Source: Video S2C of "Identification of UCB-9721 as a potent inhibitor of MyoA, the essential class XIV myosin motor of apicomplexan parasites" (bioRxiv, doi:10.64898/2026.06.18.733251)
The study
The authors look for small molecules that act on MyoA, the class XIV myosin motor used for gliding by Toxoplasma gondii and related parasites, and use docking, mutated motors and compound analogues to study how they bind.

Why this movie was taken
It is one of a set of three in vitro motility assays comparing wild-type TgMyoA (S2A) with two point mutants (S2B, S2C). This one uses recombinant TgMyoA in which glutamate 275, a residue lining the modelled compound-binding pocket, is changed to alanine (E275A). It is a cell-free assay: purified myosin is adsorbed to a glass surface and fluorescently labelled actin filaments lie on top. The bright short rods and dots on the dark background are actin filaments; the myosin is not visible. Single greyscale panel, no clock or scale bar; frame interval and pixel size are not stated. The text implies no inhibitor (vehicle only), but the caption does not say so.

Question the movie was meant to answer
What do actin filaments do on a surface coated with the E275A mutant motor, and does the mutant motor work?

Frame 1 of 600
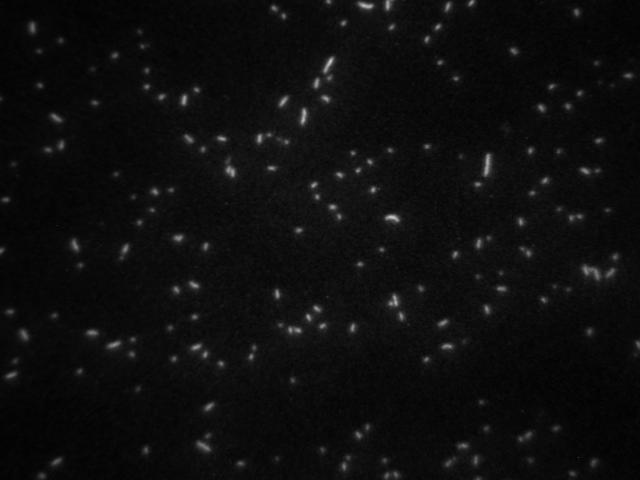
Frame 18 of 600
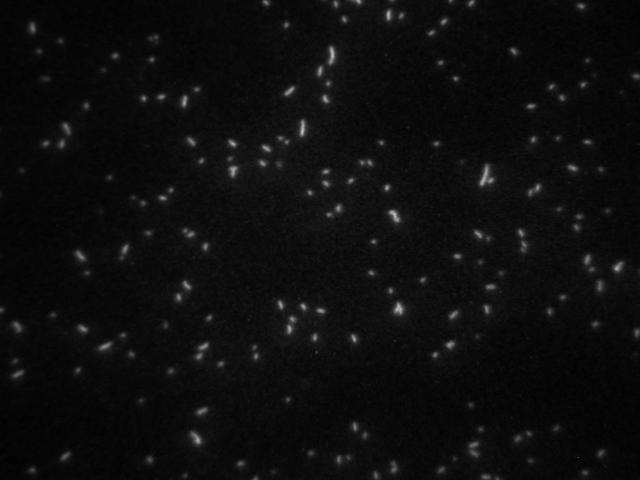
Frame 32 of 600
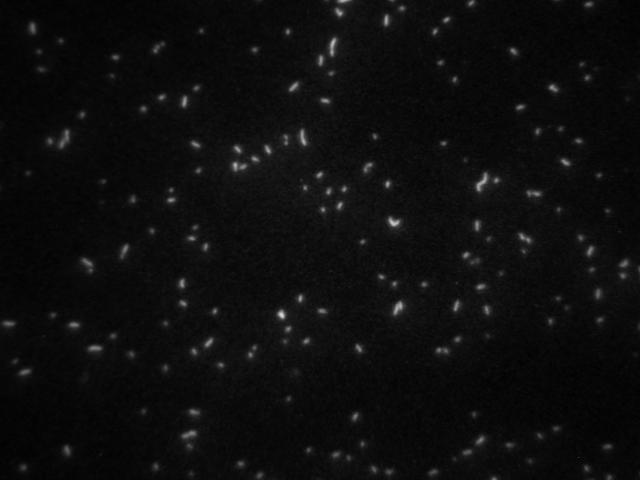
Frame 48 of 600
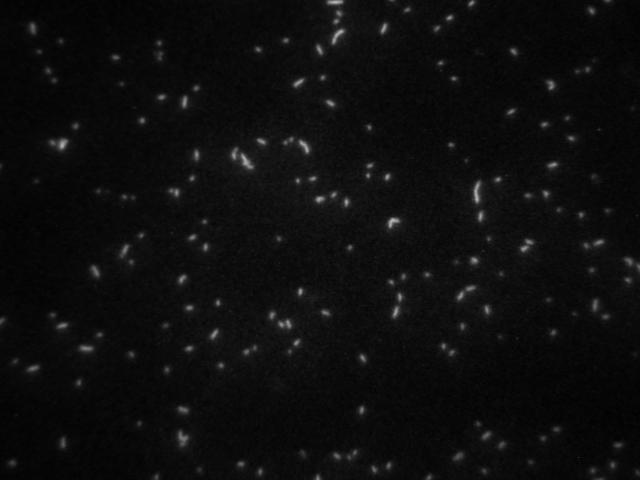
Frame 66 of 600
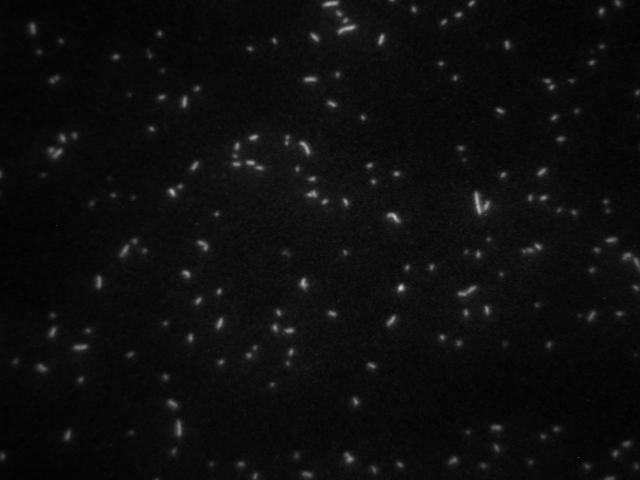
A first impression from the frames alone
A rod held for nearly 100 frames comes free and glides at about the normal pace. The frames show this rod at one site with little change of angle from frame 1 to about 98. It then tilts (98-103), leaves the site empty and travels toward the lower left until 150. Its net speed is about that of the longest filament over the same period. My notes said the stuck fraction showed no release, so this corrects them. Inference: at least some holding contacts are reversible on a time scale of about 100 frames. That fits a slowly detaching or temporarily dead-end head better than permanent glue to glass. Rapid full-pace gliding after release suggests the surrounding heads were active all along and one or a few contacts were the brake. The rotation just before departure would fit loss of one of two anchors.

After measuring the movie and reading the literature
Stuck actin rod comes free and glides away
On glass coated with a weakened parasite motor, one actin rod sat still for at least 95 frames and then slid off without a long ramp-up, an example of the stop-and-go motion already known from this kind of assay.

What held this rod is untested: the films include no ATP series, dead-head removal or myosin-free surface. What can be seen is the release.

Actin filaments lie on glass coated with a weakened parasite myosin, E275A. The first reader saw a rod held for about 100 frames come free and glide. That is right, for one rod in one 150-frame clip. The file replays the clip four times, pixel for pixel, so the later 'recurrence' is the same event.

With stage drift removed, the rod at (487,309) stays within 0.14 px (SD) to frame 95 and leaves at 96-97. One unbroken track with steady brightness joins the two states, and no other filament is within 23 px. Replacement by a passing rod or a knock is not supported.

Two parts of the reading need narrowing. The rod slides about one pixel along its axis before its main turn, so loss of one of two anchors is not indicated. Its pace is normal only as net travel, 0.62 px per frame against about 0.6 for the longest filament. Over short windows it runs at 0.82, above the 90th percentile (0.71) of 65 similar movers. The second released rod was not unusually fast, so no general speed-up is claimed.

Of 25 objects held at the start, two clearly release, one shifts slowly and 16 stay. Two gliding rods pause and resume, and three convincingly stop. On inactive R249A, 125 of 136 stay and one exit is ambiguous. The contrast points to working motors but is borderline (p about 0.06, computed by hand). The inhibitor movie has one plausible release; wild-type flags were not checked by eye.

The simplest account is a reversible brake among working heads. A slowly detaching head, a damaged head and a contact with the glass all fit. Heads active before release are an inference from the abrupt start.

Figures 2 and 6, the Methods and the video legends give speed and fraction moving, with no pauses or releases. In print the behaviour is familiar: long pauses with strongly binding myosin, zero-velocity phases, dead heads as obstacles. Only its appearance in this mutant is left as new.

One practical inference: the cited protocol's 10 frames per second and captioned speeds imply about 0.1 um per pixel. This rod then covers about 3.3 um net, about 4 um along its path, below the 5 um needed to count as moving. Frame rate and pixel size are not stated for this movie.

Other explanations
(1) Reversible non-specific sticking to the glass, 35%: cannot be separated from a head here; held rods on R249A have angle SD median 3.7 deg (65 rods), the same as this rod (3.8), so angle does not discriminate. (2) A patch without active motors, then drift onto working ones, 8%: against, no movement over 0.14 px SD for 95 frames. (3) Knocked loose by a passing filament, 2%: nothing within 23 px. (4) Detached and replaced by another rod, under 1%: unbroken track and steady brightness. (5) The E275A change itself makes long-lived bound heads, about 12%, a part of the 50% for heads: untested; plotted fraction moving is about 0.78 for E275A and 0.81 for wild type (Fig. 6), which gives it no support. (6) Loss of one of two anchors shown by tilting: came out against; the axial slide begins before the large turn. It does not exclude two anchors letting go together.

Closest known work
Nearest: PMC5524339 (opened). Same: pauses and moving phases of relatively constant speed on a surface with strongly binding myosin. Differs: Dictyostelium G680V deliberately mixed into skeletal HMM, moving phases about twofold faster. PMC6445948 (opened): sudden stops and zero-velocity phases described as usual in this assay. PMC6494787 (opened): dead heads are obstacles; removing or blocking them raises the motile fraction. PMC10185354 (passages opened): the cited protocol, 10 frames/s; word search for stuck or intermittent filaments returned none. What is left as new: only that such a release is visible with TgMyoA E275A, in one clip.

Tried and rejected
Flagged releases rejected by eye: (559,209), a mover passing a faint fixed spot (identity swap); (393,216), a pinned curling filament; objects at the frame edge; S1B (145,432) and (269,454). Flagged arrests: three are convincing by eye ((328,91), (304,143), (375,471)); (406,307) is followed for only 20 frames after stopping, (521,457) overlaps a fixed spot, (344,205) was slow, others leave the frame or merge, so the earlier 'at least five' is withdrawn. My first comparison of net rod speed with 5-frame mover speeds was not like for like and is replaced. Track splitting inflates held-episode counts, so no dwell-time distribution or rate is claimed. Only 3 comparable held rods in E275A passed the angle test, too few for a comparison.

